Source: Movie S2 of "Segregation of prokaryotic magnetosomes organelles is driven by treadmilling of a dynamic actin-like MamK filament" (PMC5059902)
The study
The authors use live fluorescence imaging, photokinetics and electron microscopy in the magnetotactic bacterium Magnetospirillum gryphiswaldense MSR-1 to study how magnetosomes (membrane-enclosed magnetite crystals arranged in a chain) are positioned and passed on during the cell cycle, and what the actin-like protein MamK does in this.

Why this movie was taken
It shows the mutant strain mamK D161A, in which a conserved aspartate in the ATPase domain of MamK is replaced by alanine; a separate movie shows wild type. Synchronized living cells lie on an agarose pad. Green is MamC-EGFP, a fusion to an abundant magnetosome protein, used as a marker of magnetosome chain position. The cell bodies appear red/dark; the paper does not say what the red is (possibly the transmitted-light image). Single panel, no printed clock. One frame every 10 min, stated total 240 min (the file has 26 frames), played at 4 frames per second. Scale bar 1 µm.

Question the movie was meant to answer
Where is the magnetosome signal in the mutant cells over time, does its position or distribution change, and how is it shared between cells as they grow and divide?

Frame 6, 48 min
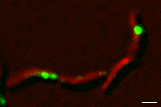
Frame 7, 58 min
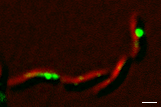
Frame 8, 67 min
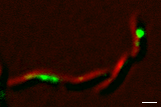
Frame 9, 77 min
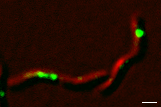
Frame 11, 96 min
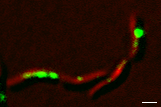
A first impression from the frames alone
Episodic jump: one lobe moves about 0.5 µm inward in about 20 min while its partner stays put. Frames: between 58 and 77 min the lobe spacing grows from about 0.4 to 0.9 µm. Nearly all of this comes from the inner lobe moving away from the junction; the outer lobe and the cell body hardly move. Both lobes are sharp at 77 min, so blur alone does not explain it. From 86 min the gap fills with signal. The averaged creep over 240 min hides this burst. Its rate, roughly 0.025 µm/min, is not slower than the wild-type separation quoted in the summary (about 0.9 µm per half in 95 min). Inference: MamK D161A may leave magnetosomes mostly anchored but able to slip or be pulled briefly once a tether or magnetic contact between groups gives way. The defect would then lie in how often or how persistently they move, not in speed. A roll exposing another part of the row is the main alternative.

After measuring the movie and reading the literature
Part of a magnetosome row shifts in mutant
In one bacterium with a stalled MamK filament, the two brightest parts of its row of magnetic organelles became about a third of a micrometre farther apart within 20-30 minutes and stayed so for at least an hour, as light shifted from one place in the row to another, although the movie cannot show whether particles truly moved.

What these files cannot test comes first: there are no z-stacks, no membrane marker, no interval under ten minutes, no fixed cells and no mamK deletion. So nothing here bears on tethers, slip or magnetic contact, and the case rests on one step in one cell.

Magnetospirillum holds its magnetic organelles in a row along MamK, an actin-like filament. The D161A filament is nearly static, and the authors call the rows rather static. The first reader saw one bright group jump 0.5 µm while its neighbour stayed.

A lasting change is there. The two brightest groups were 0.52 ± 0.04 µm apart in frames 4-7 and 0.87 ± 0.04 µm in frames 9-14. The step is 0.34 µm; the larger figure starts from frame 7, when the cell outline was displaced too.

The group did not jump whole. A shoulder stayed behind. On unclipped pixels, fixed emitters beat a sliding lobe in 11 of 11 frames, while a similar comparison did detect sliding in a wild-type cell. Signal at the old place fell from 392 to 206 and rose from 104 to 289 five pixels away, so the sum was unchanged. The new place's share rose from 0.23 to 0.58 and stayed near that through frame 18. Either half the group moved, or tilt or focus lit other stationary groups. Across the whole movie the share does correlate with reduced sharpness of a polar spot in another cell (rho -0.40, p 0.04), which counts against me. Yet frame 9 was as sharp as the early frames and already rearranged, and frames 9-18 show no correlation. I lean to movement, about even odds.

The remaining claims weaken. The gap does not clearly fill before frame 12, and all spots brighten at frame 11. At about 17 nm/min the step is near the wild-type mean of 18.4, but it is the largest excursion chosen from one cell, against mutant averages of 3.6-9.3 from 19 cells. Wild-type halves also move in short bouts, and the mutant overview gave no clean repeat.

Fig. 1c-d plot this cell, including the slanting streak, and the text credits new synthesis. Synthesis alone would not halve signal at the old place, so that account may be incomplete for this row. The idea is already in print: AMB-1 cells with D161A mix static and loosely attached magnetosomes. What remains is one possible example in a sister species.

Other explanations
(a) Tilt, roll or focus lighting different stationary groups: 0.3. For: fixed positions fit 11 of 11 frames; share correlates with sharpness overall (p 0.04); frame 7 shifts with the outline; row tilt changes between frames 5 and 9; outer lobe brightens (262 to 377, frames 7-9). Against: frame 9 is as sharp as frames 3-6; no correlation in frames 9-18; persistence. Roll itself is untested.
(b) De novo synthesis at the chain end, the authors' reading: 0.15 for this step. For: row signal rises 17101 to 20937 over frames 7-10. Against: it does not halve the 45-px signal.
(c) Drift, repeats, clipping or noise only: 0.05. Frames differ, and the result survives excluding clipped pixels.

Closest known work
Nearest: PMC5550748 (opened), Taoka 2017, M. magneticum AMB-1. Cells with MamK D161A or E143A contain both static and dynamic magnetosomes that 'continuously attached and detached' along the long axis; n = 380 D161A cells in 3-h imaging, examples at 1-min intervals. Same: the substitution and the 'mostly anchored but slipping' idea. Differs: species, expression in a mamK deletion, no lobe-spacing step. Left as new: only one candidate event in MSR-1.
PMC9512821 (opened): AMB-1 mcaA deletion moves at about 20 nm/min; mcaB deletion gives incomplete, random positioning.
PMC5059902 (source, opened): see above.

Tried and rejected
Four-Gaussian fit: flat spacing of about 0.5 µm because one component stuck to the residual shoulder. Frame 8 as a blend of 7 and 9: inconclusive. Outer-lobe picks in frames 2, 3 and 24 failed and were not used. Movie S3 tracks: confounded. Clipping as the cause: rejected by the unclipped refit. Focus as the cause: weakened, not excluded. Whole-lobe jump: rejected in favour of redistribution.

